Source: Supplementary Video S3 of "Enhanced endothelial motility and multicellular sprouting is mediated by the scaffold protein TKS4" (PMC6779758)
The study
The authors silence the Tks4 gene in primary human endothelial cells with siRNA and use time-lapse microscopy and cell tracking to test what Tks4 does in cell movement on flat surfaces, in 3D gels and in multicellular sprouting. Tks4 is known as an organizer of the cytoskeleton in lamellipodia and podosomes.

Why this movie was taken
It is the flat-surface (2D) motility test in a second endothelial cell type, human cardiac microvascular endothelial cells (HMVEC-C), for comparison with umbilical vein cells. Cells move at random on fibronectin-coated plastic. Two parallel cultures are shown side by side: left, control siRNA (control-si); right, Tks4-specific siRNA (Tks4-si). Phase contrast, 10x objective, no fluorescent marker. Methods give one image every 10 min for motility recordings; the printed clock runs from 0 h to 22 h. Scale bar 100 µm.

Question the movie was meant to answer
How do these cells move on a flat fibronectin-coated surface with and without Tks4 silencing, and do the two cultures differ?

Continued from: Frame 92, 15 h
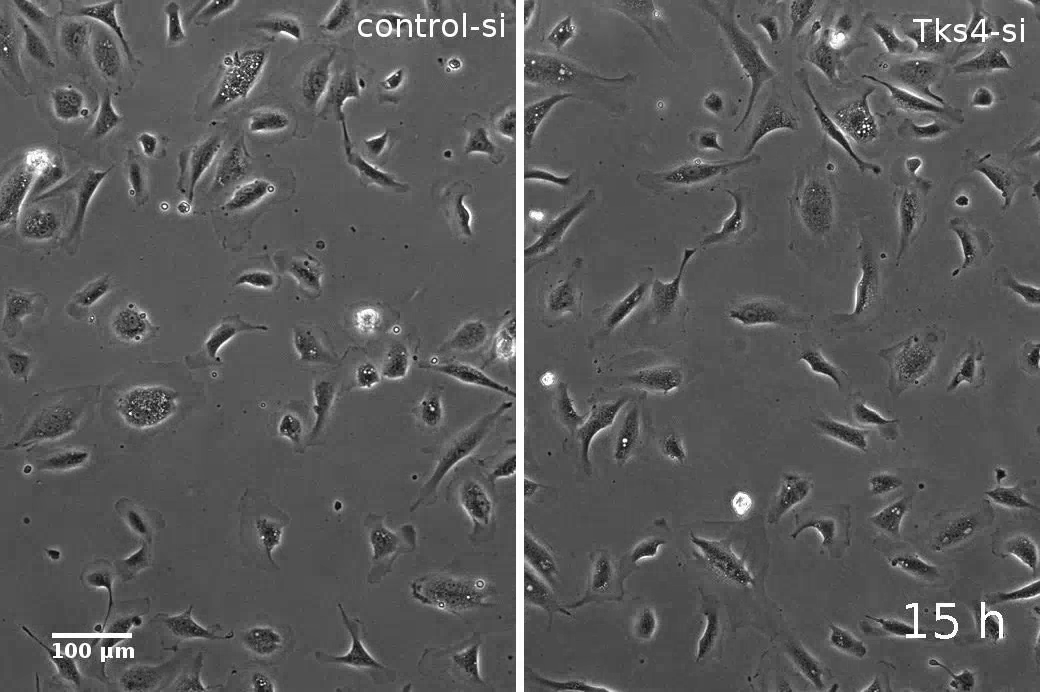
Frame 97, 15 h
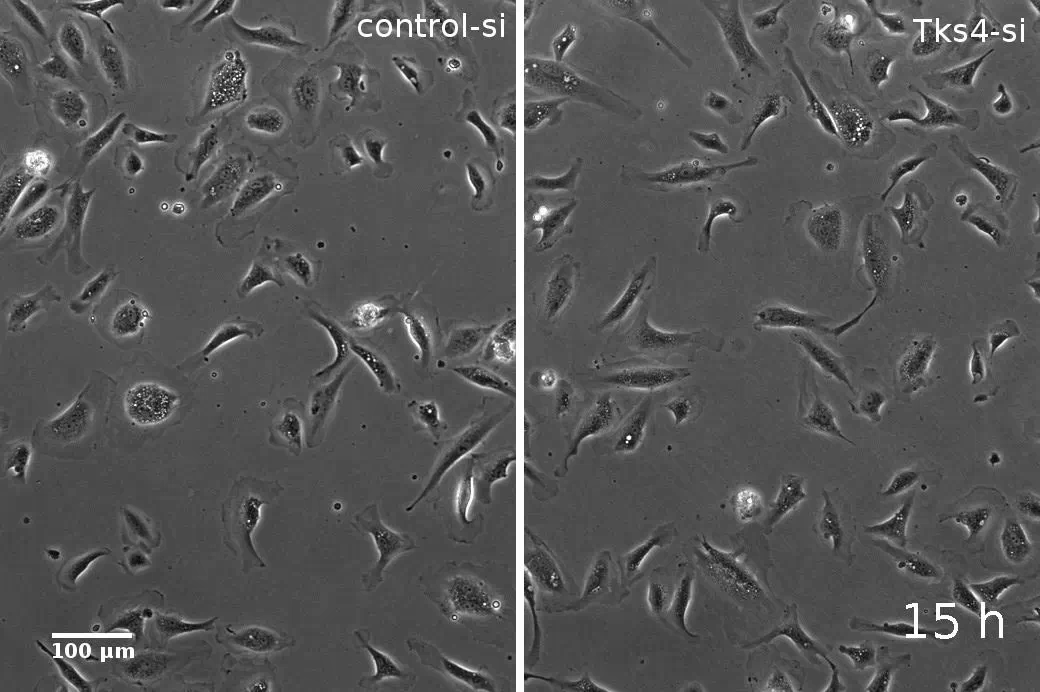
Contact loss is now followed by fresh contact, so cells that compacted quickly rebuild an axis. Beside the refractile granular control cell, compact cells stretch into crescents and spindles within about 20-30 min and touch again at their ends. Probably Rac-driven protrusion restarts once contraction eases; the movie cannot show whether junctions form.

Elsewhere, release drives movement. A control spindle separates from the cell above and shortens, while that cell reels in its tail and spreads into a polygon. The tethered Tks4-si cell frees its strand and moves roughly 50 µm farther behind a broad crescent lamella. Another Tks4-si cell does the opposite: its trailing process lengthens and thins toward a neighbour while the body gains a broad lamella, suggesting persistent rear adhesion.

Two bright rounded Tks4-si cells dim into ragged, granular bodies without daughters. The one that rounded at 14 h has shrunk, so it is probably dying; for the later, wider one respreading also remains possible. The broad granular control cell does not travel, but its central body rounds from an oval and brightens slightly, probably becoming thicker while its thin lamella persists. No silencing effect is evident by eye.

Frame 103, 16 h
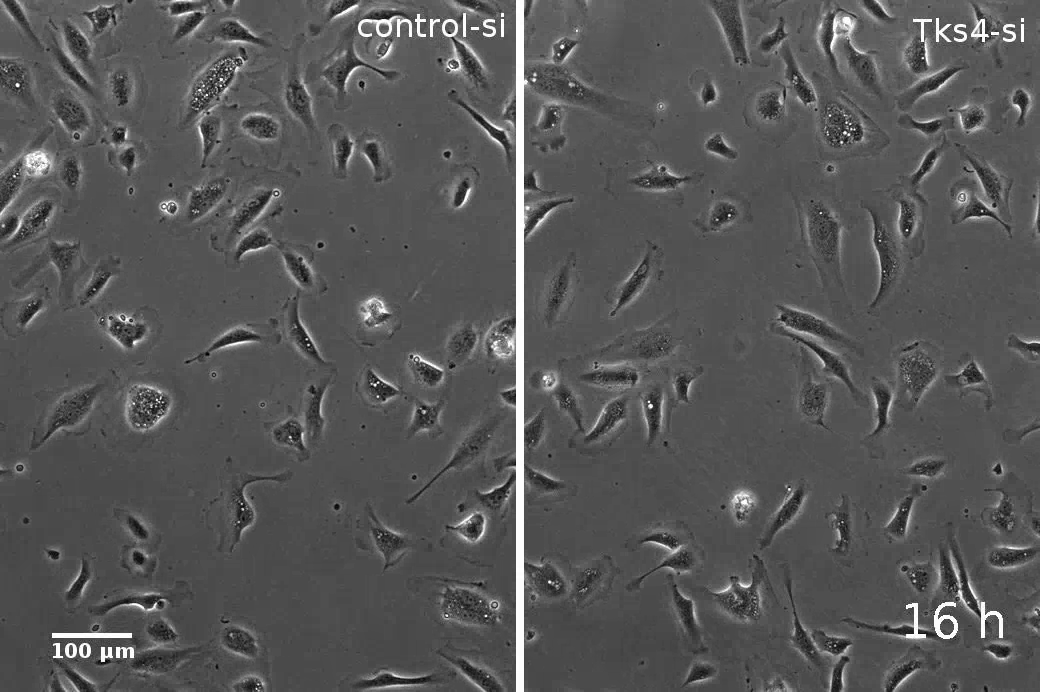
Slow stretching again ends in fast recoil, and the timing points to abrupt adhesion release. The control spindle touching the refractile granular cell holds its process for about 20 min, then frees it and compacts within 10-20 min, its body shifting roughly 40 µm; a neighbouring spindle later collapses into a wedge. The contacts re-formed at 15 h thus lasted under an hour.

Tks4-si cells show the same sequence. The trailing process that suggested persistent rear adhesion lets go early, and its cell then re-extends into a long, curved spindle. Another cell draws its arm out thin, loses it within about 10 min and flattens. Nearby, a tailed cell becomes a disc and then elongates again, probably as Rac-driven protrusion restarts once tension drops.

The bright granular Tks4-si cell stays compact without respreading, which makes death more likely. The broad granular control cell stays put. Silencing leaves this stretch-release cycle intact, with no motility difference evident by eye.

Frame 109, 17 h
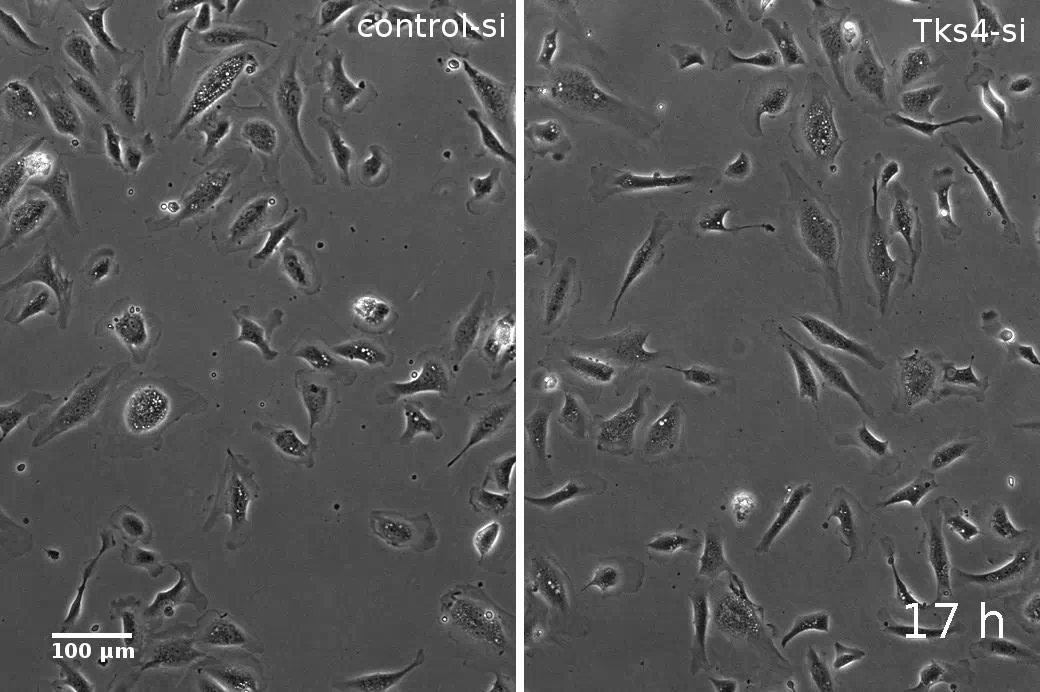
Release is not always abrupt, which qualifies the recoil emphasis of the last note: the long-tailed control cell draws its trailing tip in steadily by about 60 µm over the hour, following its advancing body. Rear adhesions probably disassemble or slide nearly as fast as the front moves, so the cell advances without a stall.

Other control cells turn by discarding a protrusion. A branched cell pulls in its long side arm within about 30-40 min and becomes bipolar almost in place. A small granular cell instead travels about 50 µm and ends beside a neighbour.

In Tks4-si, a spindle shortens and then stretches to about 145 µm as its front advances, its tail tip nearly fixed, probably through persistent rear adhesion. A nearby cell extends a tail, withdraws it and spreads into a polygon. The bright granular cell remains compact, still consistent with death. Silenced cells thus keep both protrusion and retraction, and no motility difference is evident by eye.

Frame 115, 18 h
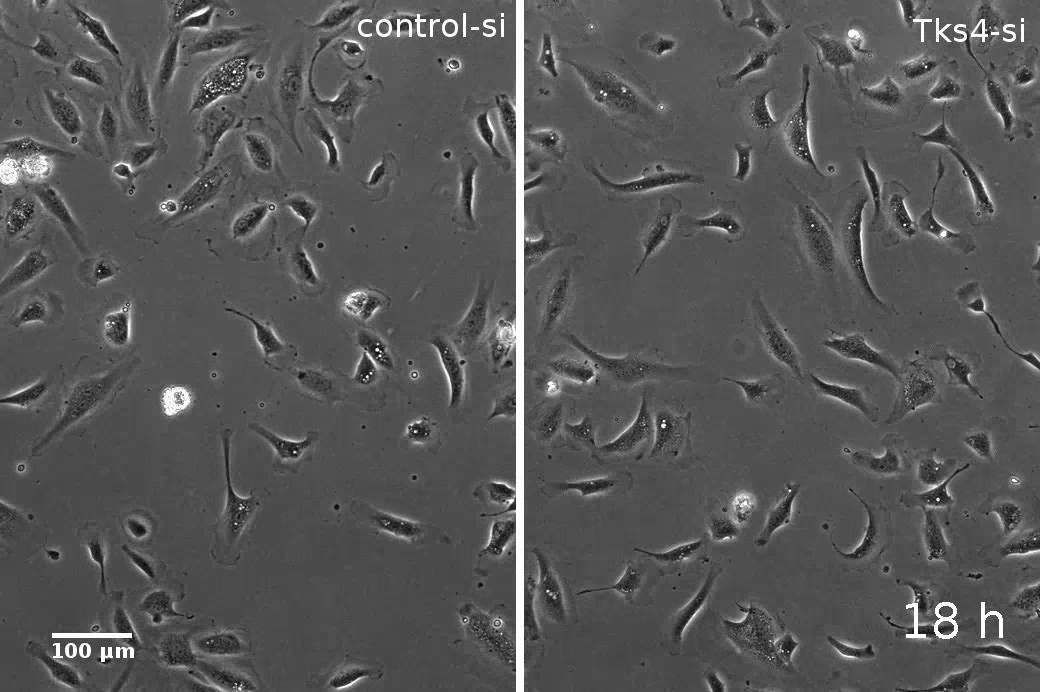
Stored tension now ends in wholesale collapse. A broad, granular control cell, apparently the one that had long stayed put, keeps its lamella for most of the hour. Within about 10 min it then becomes a refractile, granular ball roughly 35 µm away. Early in the hour, a second granular control cell at the field edge had turned just as quickly into a lumpy, refractile body beside one that was already bright. Simultaneous loss of most adhesions under actomyosin contraction would explain this speed. The rough texture and displacement favour detachment or death, but mitotic rounding remains possible until daughters or remnants appear.

Other cells redistribute polarity. A branched control cell becomes a spindle with a long, thin tail, its body nearly in place, and a star-shaped one tapers into a single trailing process while its body shifts slightly.

In Tks4-si, a tailed cell withdraws its process, flattens within about 20-30 min, then extends an arm on the opposite side. Two broad cells narrow into long, curved spindles, and another stretches to about 190 µm. The bright granular Tks4-si cell remains compact. Silencing still permits full reversal, with no motility difference evident by eye.

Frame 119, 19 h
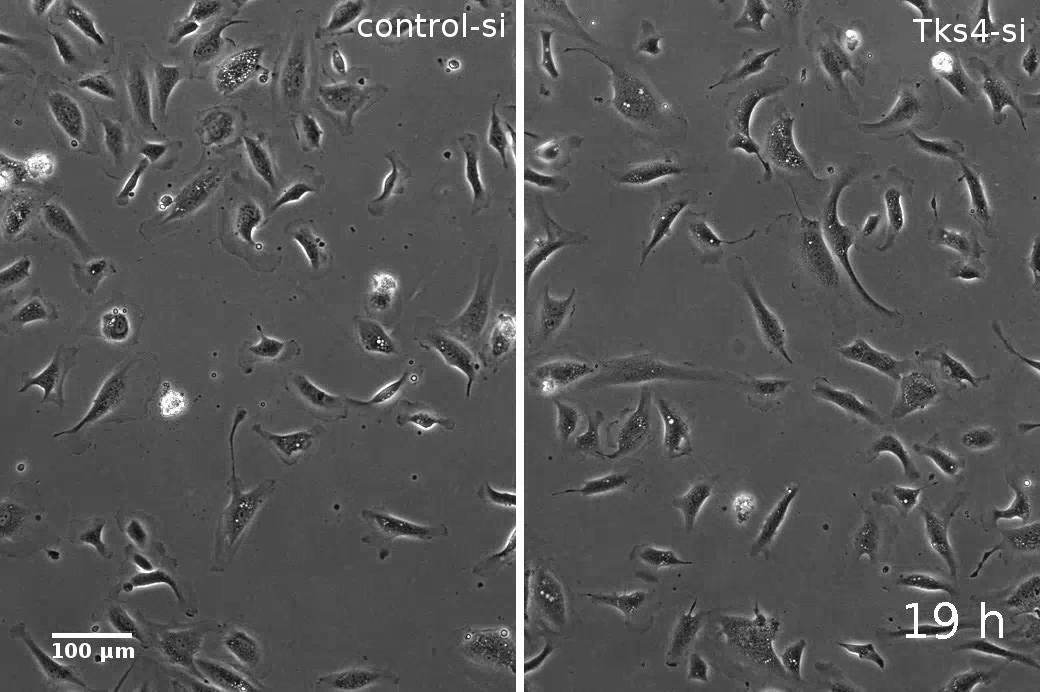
Tethers between cells and to the substrate now fail, and freed cells rebuild a front. In Tks4-si, the long strand joining a dumbbell-shaped pair is lost within about 20 min; one partner compacts and moves roughly 30 µm toward a neighbour. A tall spindle holds its upper tail for most of the hour, then pulls it in within about 10 min and broadens. A three-armed cell instead drops one arm and stretches to about 230 µm, meeting cells at both ends.

A control cell shortens its tail more gradually and becomes a crescent. A granular control cell leaves one partner, touches another through a thinning process, then separates. Actomyosin tension probably outpulls adhesions and any early junctions in both cultures.

The collapsed control ball stays refractile and ragged without daughters, making death likelier than mitosis. A spread Tks4-si cell rounds up within about 10 min, consistent with mitosis or detachment. No motility difference is evident by eye.

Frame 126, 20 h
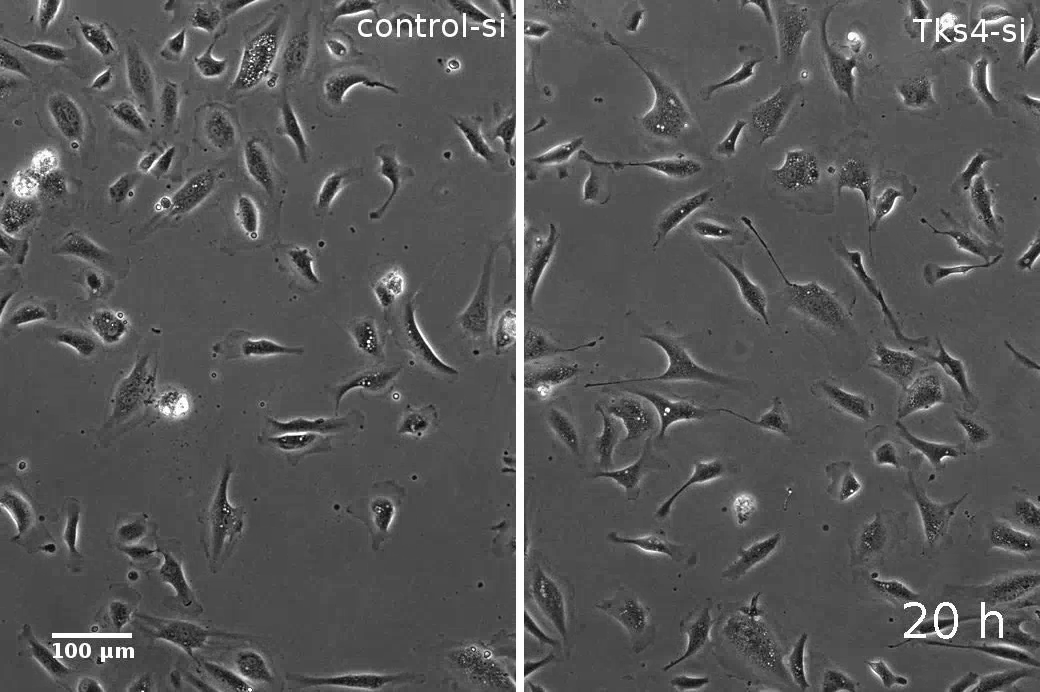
Cells in both cultures keep trading extension for compaction, and a notched control cell shows how fast a front can grow and be withdrawn. It fills out into a broad disc within about 10 min, then narrows to an oval almost in place, probably because Rac-driven spreading gives way to contraction before a rear is defined. Elsewhere retraction accompanies travel: a star-shaped control cell loses its arms and shifts roughly 50 µm to a neighbour, and another progressively reels in its long, bulb-tipped tail. Two control cells draw together and align side by side.

In Tks4-si, a granular cell advances tens of micrometres while a thin tail of about 100 µm remains stretched behind it, suggesting persistent rear adhesion. The roughly 230 µm cell gathers into a concave, multi-armed shape, still trailing one long process.

The collapsed control ball remains ragged without daughters, strengthening the case for death. The refractile body first seen at the control field edge at 18 h moves back into view beside the older bright one, still without respreading, so it is not a new collapse. Silenced cells still protrude and advance, with no motility difference evident by eye.

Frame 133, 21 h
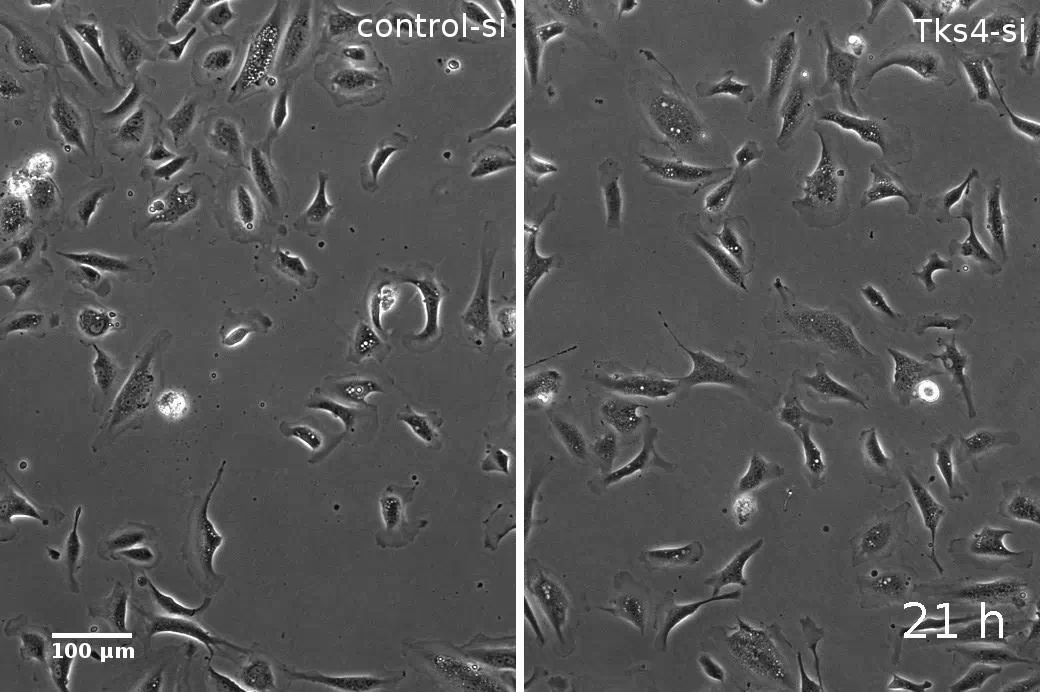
Strained cells now let go in different ways, either by steady reeling-in or by parting from a partner. The granular Tks4-si cell with the 100 µm tail holds its tip almost fixed for about 20 min, then draws it in over the remaining time to a short stub while its body shifts only slightly. Rear adhesions probably slide or turn over under actomyosin tension, so the persistent attachment inferred at 20 h was temporary. A nearby long spindle separates within about 10 min. The upper part shortens; the lower compacts and respreads as a small bar, so this was probably two cells joined end to end.

A spread Tks4-si cell thickens, roughens at its margin and rounds into a smooth, bright sphere, favouring mitosis although no daughters have appeared.

In control-si, a long spindle becomes a deep crescent beside a refractile cell, another spindle compacts, and the aligned pair separates. The collapsed ball still has no daughters. No motility difference is evident by eye.

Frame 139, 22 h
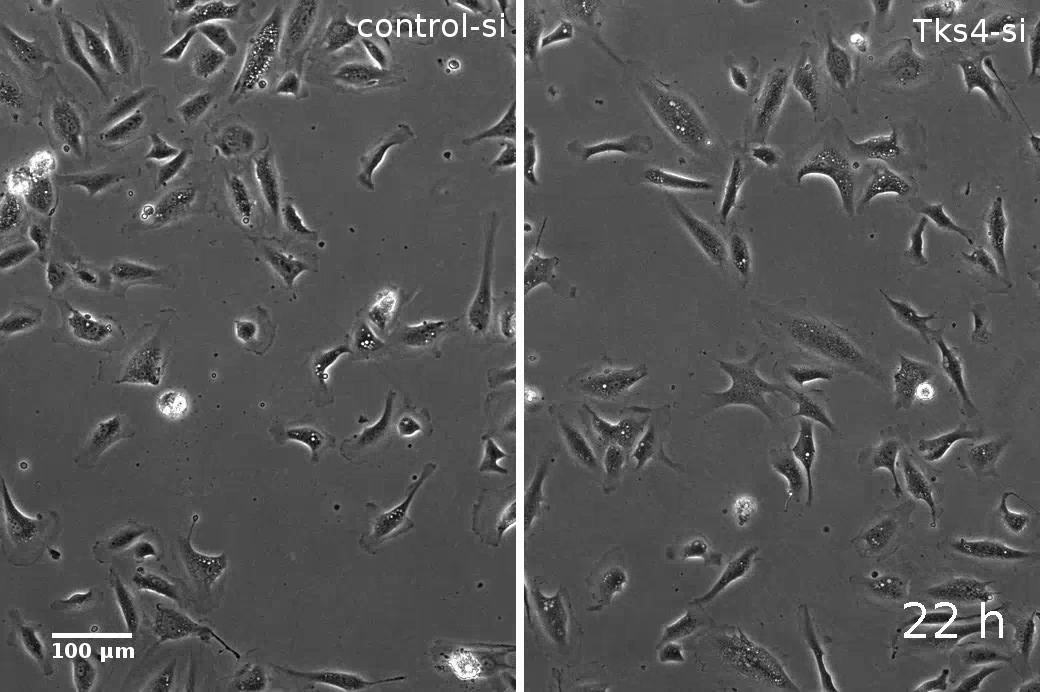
Polarity turns quickly to the end of the recording, and a released rear often comes before a new axis. In Tks4-si, a short upright cell widens its front, pulls in its tail and compacts within about 20 min. It then re-extends nearly at right angles, roughly 65 µm from its start. The concave, many-armed Tks4-si cell tears free of its longest process, whose strand stays on the substrate and breaks up, and then spreads into a star. The granular long-tailed cell merely draws in its last stub and stays elongated. Probably rear detachment lowers tension and lets Rac-driven protrusion choose new sites.

Control cells do likewise: the deep crescent leaves its refractile neighbour and swings nearly sideways, and an oval cell stretches to about 125 µm. A broad granular control cell collapses within about 10 min into a bright, then ragged mass, suggesting death or detachment.

The smooth Tks4-si sphere shrinks and dims without visible daughters, so mitosis is unconfirmed. After 22 h, silencing clearly leaves spreading, turning and crawling possible. No motility difference is evident by eye, although a modest one would need tracking.

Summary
These endothelial cells crawl by a repeating cycle. Integrin adhesions grip fibronectin, actin-driven lamellae advance, and actomyosin probably builds tension until one end lets go. At 0 h many cells in both cultures are broad discs; over about 2 h many elongate, often without travelling. From 3 h polarity proves reversible, and by 6 h release of one end converts stretching into displacement of tens of micrometres. Cells then keep moving between spindle, crescent, star and disc forms until 22 h. Rear release ranges from recoil within about 10-20 min to steady reeling-in over an hour (17 h); some tails tear and leave strands (3 and 22 h). Most followed contacts break, and neither culture forms a closed sheet. Divisions give respreading daughters in both (control 3 and 10 h; Tks4-si 2, 3, 13 and 15 h). A few granular cells collapse into refractile balls without daughters, in control (18 and 22 h) and in Tks4-si (15 h). The molecular steps are inferred, since phase contrast shows only shape and position.

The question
Cells in both cultures move individually, with frequent turns, stalls and tail retractions, and tracking shows no loss of flat-surface motility after silencing. Mean net displacement is about 21 µm per hour in control and 22 in Tks4-si (roughly 200 track segments each, 95% intervals 19-22 and 21-23); a control cell that visibly stays put scores about 5-6. Medians are slightly higher in Tks4-si (21 against 18), but this is one field per condition with non-independent tracks, and slow granular cells weigh on the control, so it is not evidence of a gain. Tks4-si cells also spread, polarize and divide, so normal Tks4 levels do not appear essential for this crawling, provided knockdown was effective. In HeLa cells, loss of Tks4 reduced growth-factor-induced lamellipodia and spreading on fibronectin [PMC3160312]; no such gross defect is evident here, perhaps because of cell type, residual protein or compensation. Equality would need replicated tracking with knockdown checked. The movie says nothing about movement in 3D gels or sprouting.

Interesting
1. Early elongation overlaps in the two cultures: clearly elongated bodies rise from about a fifth to a third over 2 h, and by 16-22 h the share is again nearer a fifth. A shared trigger such as fresh medium could polarize the cells transiently. I am fairly sure of the rise, unsure of its cause. Vary medium-change time and serum, and image Rac and RhoA biosensors.

2. Elongation and travel are uncoupled: spindles reach 150-200 µm around a nearly fixed body, then move when one end frees (6, 9, 14 h). Adhesion release may limit speed more than protrusion does. Moderate confidence. Combine traction-force and paxillin imaging with mild myosin inhibition or different fibronectin densities, in both siRNA conditions.

3. Some broad, granular cells remain in place for hours and then collapse within about 10-20 min without daughters, in control (18 and 22 h) and Tks4-si (15 h, unrecovered for the last 8 h), while smaller cells keep dividing. They may be senescent or stressed cells that detach or die, independently of silencing. Confidence is low, since granularity is not specific and few cells were followed. Test with senescence-associated β-galactosidase, EdU and live caspase or membrane-integrity dyes, scoring both cultures.

